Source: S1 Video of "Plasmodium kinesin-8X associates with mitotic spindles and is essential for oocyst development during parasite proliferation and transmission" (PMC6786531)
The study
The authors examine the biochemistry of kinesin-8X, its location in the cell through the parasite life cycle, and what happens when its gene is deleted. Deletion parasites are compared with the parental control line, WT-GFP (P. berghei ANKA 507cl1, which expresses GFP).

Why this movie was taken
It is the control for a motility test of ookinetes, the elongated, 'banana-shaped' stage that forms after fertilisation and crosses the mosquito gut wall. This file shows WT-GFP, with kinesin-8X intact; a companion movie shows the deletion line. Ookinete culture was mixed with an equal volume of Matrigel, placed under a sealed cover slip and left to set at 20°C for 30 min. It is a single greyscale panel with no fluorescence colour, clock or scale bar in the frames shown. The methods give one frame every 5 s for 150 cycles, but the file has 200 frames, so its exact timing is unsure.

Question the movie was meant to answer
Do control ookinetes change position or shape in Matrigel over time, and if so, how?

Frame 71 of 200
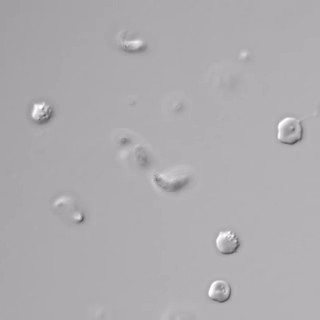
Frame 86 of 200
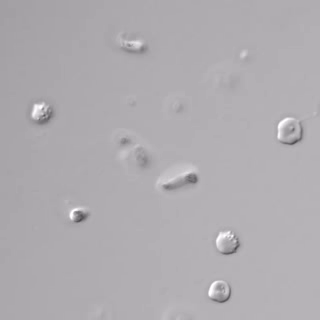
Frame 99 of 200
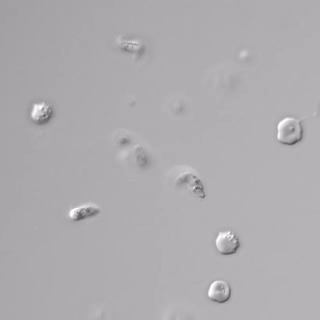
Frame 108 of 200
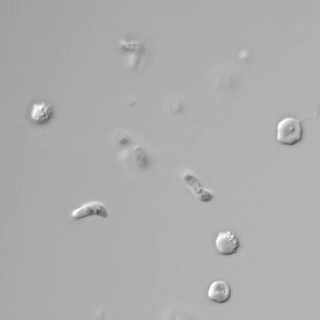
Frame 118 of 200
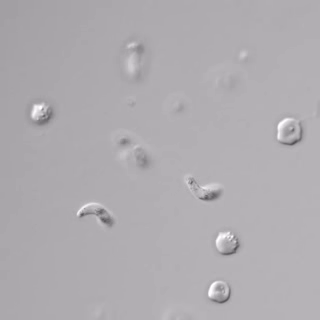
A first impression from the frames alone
The left-hand ookinete seems to corkscrew with nearly the same period as the central one, so its 'sharp turn' may be part of a regular helix. Seen: the left-hand cell shows an arch near frames 57, 114 and 171, about 57 frames apart. A V or cup falls between or after these near frames 145-148 and again near 200. The notes read frames 139-155 as a steering event, but the down-up-down zigzag fits one half-turn of a helix. The central cell repeats every 52-60 frames, out of phase with this one, so a shared disturbance is unlikely to pace both. Inference: two cells in different places and orientations with the same period suggest that turn time is set by the cell (curvature, cytoskeletal twist, motor speed) and not by local gel. The left-hand cell fits poorly before frame 57, when it crept, and near frame 80 it is almost end-on.

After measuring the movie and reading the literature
Malaria parasite's sharp turn fits ordinary corkscrew motion
A malaria ookinete that seems to swerve sharply is moving along a steady direction with a repeating corkscrew-like cycle, at about the same frames per turn as one of its two neighbours, which is the known way these cells move and does not show a built-in clock.

Untested first: this is one focal plane with no z-stack, so the helix, its handedness and its cause are inferred, not measured.

Ookinetes are curved cells that glide through gel by an actomyosin motor and are known to trace helices. The question was whether the left control ookinete steers at frames 139-155 or is showing one phase of its helix, and whether its turn time matches its neighbour's because the cell sets it.

The observation holds in 2 of 3 moving control cells. Axis-angle tracing gives the left cell 78, 58, 58 and 55 frames and the central cell 50-64. Matching each cell's picture with itself later peaks at 58 and 56 frames. The upper, out-of-focus cell, moving only from about frame 85, gives no convincing repeat. Left and central are 18-26 frames out of phase and the red cells only drift slowly, so a common jolt does not pace them.

The one supposed swerve is best read as helix, not steering. One-turn heading stays between -8 and -13 degrees in nine windows around it. The same measure catches the central cell changing course late, from about -10 to +38 degrees. Against a perfectly fixed axis, the left cell's heading was -21 to -29 degrees in its slow opening.

That the cell, not the gel, sets turn time is not shown. With the published spread, two random cells agree within 5% about one time in nine. The left cell's own period changed. Nor is distance per turn the clear invariant: it is steadier than period across all left intervals (CV 0.11 against 0.17) but less steady in the central cell (0.15 against 0.08). Both cells share one gel.

In the deletion movie, 1 of 1 measured cell shows the same kind of cycle every 24 frames. That cannot simply be compared with 57: the paper's '5 min' stills match about 97 frame intervals in the control and 49 in the deletion movie, implying about 3.1 and 6.1 s per frame, whereas Methods say 5 s. On the figure's clock the turns last about 176 and 147 s.

S4C, the only figure of this experiment, shows stills and % motile; Fig 5 shows no motility. The biology is published: Kan and colleagues measured left-handed helices with period 1.6±0.4 min and pitch 12.6±4.2 µm and tied them to shape; Moon and colleagues attributed the helix to crescent shape and angled microtubules; IMC1h-deficient cells go straight.

So correcting 'sharp turn' to 'helix' is right for this event, but it is ordinary gliding. Separating constant time from constant pitch needs 3D tracking of many cells with verified frame times.

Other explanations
1. True steering at 139-155. For: heading differed before frame 60. Against: no heading change across the event; similar axis swings earlier. Probability 0.05.

2. Shared disturbance. Against: left and central are 18-26 frames apart in phase, red cells only drift slowly, and the upper cell does not follow. Probability 0.01.

3. Fixed cell timer. For: central period varies less (CV 0.08) than its projected advance per turn (CV 0.15). Against: left period was 78 then 55-58; upper cell gives no clear repeat. Probability 0.15.

4. Fixed distance per turn, with speed setting time. For: across all left intervals advance varies less (CV 0.11) than period (CV 0.17), and the slow interval was also slow in rotation. Against: the central cell shows the opposite, left late turns do not discriminate (0.03 each), and in the slow left interval advance per turn fell too (25 against 31-33 px). The period-speed correlation (-0.99 left, -0.28 central) is partly built in because speed contains period, and intervals overlap. Not settled; 0.35.

5. Local gel or temperature sets speed. Both cells are in one drop; not excluded. No test possible here.

6. Tracking artefact. Against: the image self-match gives the same lags and phases are visible. Probability 0.02.

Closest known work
Nearest: PMC4286792 (Kan 2014; opened, passages). 3D tracking of P. berghei ookinetes in Matrigel: 43 of 52 wild-type tracks helical, left-handed, period 1.6±0.4 min, radius 2.2±0.5 µm, pitch 12.6±4.2 µm; cytochalasin D lengthens period and lowers pitch; IMC1h-KO cells lose the helix, pointing to cell shape. Same: regular helix, limited spread of period, cell architecture as cause. Differs: this is 2D, few cells, and apparently slower turns on either clock. Left as new: only the description of these particular cells.

PMC2742896 (Moon 2009; opened, passages): helical gliding in Matrigel at 5.8 µm/min, attributed to crescent shape and slightly angled microtubules; rotation measured by counting turns.

PMC3402405 (IMC1h 2012; opened, passages): 84% of motile WT ookinetes glide helically; the mutant goes straight.

PMC8033522 (Ripp 2021; opened, passages): ookinetes adapt path but not speed to substrate elasticity, a caution against ruling out the gel.

Not opened: PMC9719560, PMC8296654, PMC11708024, PMC3447748 (openings only, in searches).

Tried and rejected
First segmentation failed from wrong seeds. A time-distant background gave false jumps in the left trace; replaced. Three deletion-movie trackers locked onto red cells or lost the cell; a restricted window worked. Rejected on re-checking: my earlier statement that distance per turn is at least as steady as time per turn; in the central cell it is less steady (CV 0.15 against 0.08). A shared frame interval for the two movies was dropped because of S4C. Handedness from focus shading was not attempted.

